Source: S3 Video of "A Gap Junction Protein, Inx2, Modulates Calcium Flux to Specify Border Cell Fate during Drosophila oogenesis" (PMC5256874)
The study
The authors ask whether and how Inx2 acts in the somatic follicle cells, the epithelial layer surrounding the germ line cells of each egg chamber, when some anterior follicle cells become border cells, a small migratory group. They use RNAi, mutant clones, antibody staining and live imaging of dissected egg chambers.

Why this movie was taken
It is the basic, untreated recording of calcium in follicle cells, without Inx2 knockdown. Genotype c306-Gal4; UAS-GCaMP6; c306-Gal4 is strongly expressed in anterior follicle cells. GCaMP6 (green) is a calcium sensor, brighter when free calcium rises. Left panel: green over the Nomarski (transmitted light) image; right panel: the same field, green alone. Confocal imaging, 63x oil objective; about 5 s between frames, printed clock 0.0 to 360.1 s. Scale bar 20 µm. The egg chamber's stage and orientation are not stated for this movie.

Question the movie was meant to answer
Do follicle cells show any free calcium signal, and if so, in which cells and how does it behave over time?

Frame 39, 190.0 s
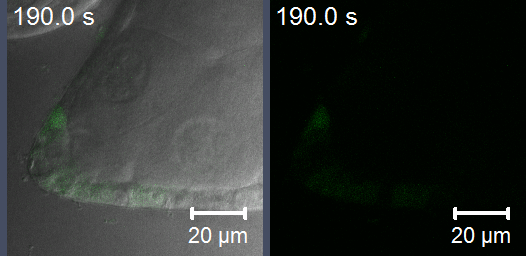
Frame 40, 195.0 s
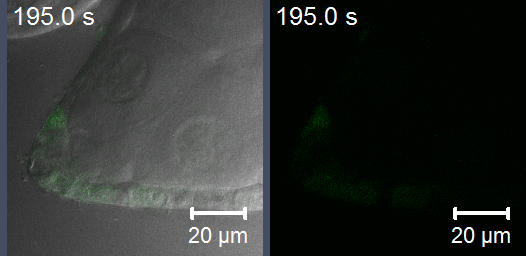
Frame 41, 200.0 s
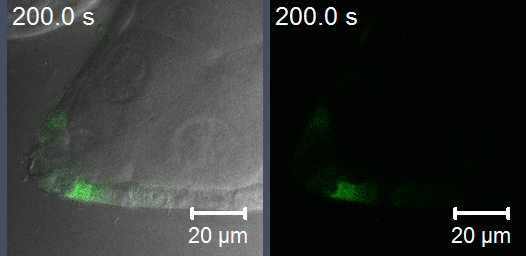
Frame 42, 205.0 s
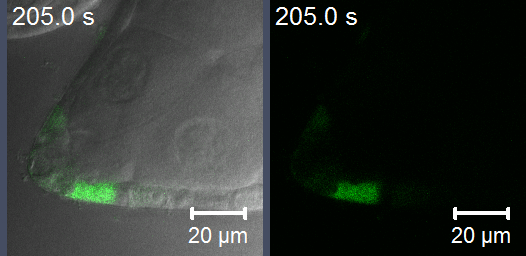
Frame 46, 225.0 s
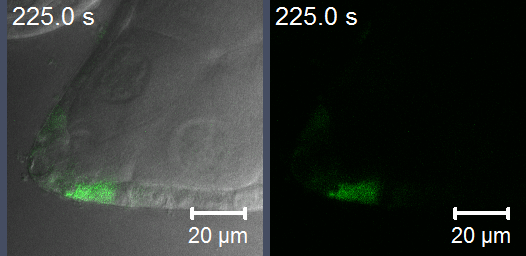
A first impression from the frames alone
One follicle cell fires and calcium rises outward in its neighbours within about 5-10 s, strongly on one side and weakly on the other. Frames: all cells here are dim at 195 s. At 200 s the tipward cell is bright and the gapward cell is graded, brightest at the shared border. At 205 s the gapward cell is fully bright, and tip signals rise only weakly by 205-215 s. The border seen later (255 s on) makes two cells more likely than one long cell, so this is the movie's clearest candidate for cell-to-cell relay. Inference: a gap junction passes IP3 or calcium, and the strength of the response depends on the receiving cell or the junction. The asymmetry between the two sides is not explained by the background.

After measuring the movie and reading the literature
Calcium passes between two neighbouring follicle cells
In one fly egg chamber a supporting cell lights up with calcium and the next cell follows within about five seconds while the cell on the other side barely responds; this is real, but it is the very event the original paper shows and plots in its Figure 5.

First, what is missing. There is no membrane marker, sampling is every 5 s, and I have one knockdown event. Whether the signal crosses a gap junction, and what carries it, is not tested by these movies. On timing alone, the neighbour's start beside the first cell's start could be chance (0.08).

What is seen is clear. At 200 s one anterior follicle cell jumps from 12 to 84 units. Its gapward neighbour is lit only near the shared border, fading across its length; 5 s later it is uniformly as bright. Drift and clipping do not explain this. The two later decay at different rates, so they behave as two compartments. On the other side the tip cell rises by only about 6 units and the outer rim peaks about 10 s after the first cell lights up. Both look real. The small rise at the dark gap is mostly optical halo.

Spread of this kind recurs but is not the rule. Of nine events with a clear start that I classified in five movies without Inx2 knockdown, four spread: this one, one each in S5 and S12 by measurement, and one in S9 by eye. Five did not: the upper cell at 110 s and the tip cell at 325 s here, and one each in S5, S7 and S9. In the Inx2 knockdown movie the single event doubles its cell and leaves both neighbours flat. With spread in only four of nine elsewhere, that one event cannot show that Inx2 is needed; the paper's own knockdown and channel-blocker comparisons carry that claim.

The best reading is short-range relay of a trigger, supported mainly by the graded front inside the receiving cell and its counterpart in S12. A shared trigger from the unlabelled germ line remains possible. Why one side responds and the other does not is open. The tip cell fires strongly at 15 and 325 s, so lack of reporter is unlikely; refractoriness and weak coupling both remain.

The finding is not new. Figure 5A prints this event, and Figure 5C plots these four cells, including the tip cell's weak bump. The text states that the wave begins in one or two cells and spreads to neighbours. S5, S6 and S7 Figures show other chambers. Wing disc papers describe local spikes, relay waves and initiator and standby cells, so partial spread is expected. What remains is an unremarked detail in one chamber: border-selective response and a late rim rise. I score it low.

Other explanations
1. Independent firing or a shared trigger, such as nurse cell or paracrine (about 17%). For: chance value 0.08; 5 of 9 events do not spread; PMC8330916 reports nurse-cell calcium passing to follicle cells, and germ line is not visible here. Against: B is graded from A's border, and S12 is also graded.
2. One long cell with an internal wave (about 7%). For: no membrane marker. Against: step near x=350, separate decays; the authors outline them as FC2 and FC3.
3. Blur, drift or display artefact for the pair (about 1%). Against: B reaches A's level, no shift, no clipping. Blur does explain most of the rise at the dark gap.
4. For the one-sided response: refractory tip cell, or poor coupling; undecided. Low reporter is unlikely: the tip reaches 83 at 15 s and 73 at 325 s. When the tip fires at 325 s, A and B do not follow (52.5 to 51.5; 13.4 to 12.6), but A was already raised.

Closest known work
PMC5256874 (source, opened in passages): nearest; same event, same four cells, same conclusion. Left as new: only the unremarked one-sidedness and the late rim rise, one chamber.
PMC8330916 (opened, passages): same group; restates the follicle-cell wave and adds nurse-cell to follicle-cell transfer by Inx2/Zpg; different layers.
PMC5317010 (opened, passages): wing disc spikes confined to local neighbours and gap-junction-dependent regenerative waves with refractory cells; different tissue.
PMC8601605 (opened, passages): wing disc initiator and standby cells, which would explain why only some neighbours respond; different tissue.
PMC4980486 (search result only): wing disc injury waves through the IP3 receptor.

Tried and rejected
Drift: the first method was uninformative, one rerun failed on a software error, the replacement passed a control. Clipping: none. Blur: rejected for the pair, accepted for the dark gap. One-cell reading: disfavoured. Circular shift of B against A: 0.08, does not support relay on timing alone. Knockdown contrast: 0 of 1 in S4 against 4 of 9 elsewhere, no discrimination. Event classification was by profiles (S3, S5, S7, S12) and by eye (S9), not blind. Not classified: the first 30 s of S3, where the tip rises from frame 1, B and C follow by frame 6 and A rises weakly; other bursts in S5, S9 and the upper cell in S12. One S4 box mislabelled in a check was re-measured in a check.

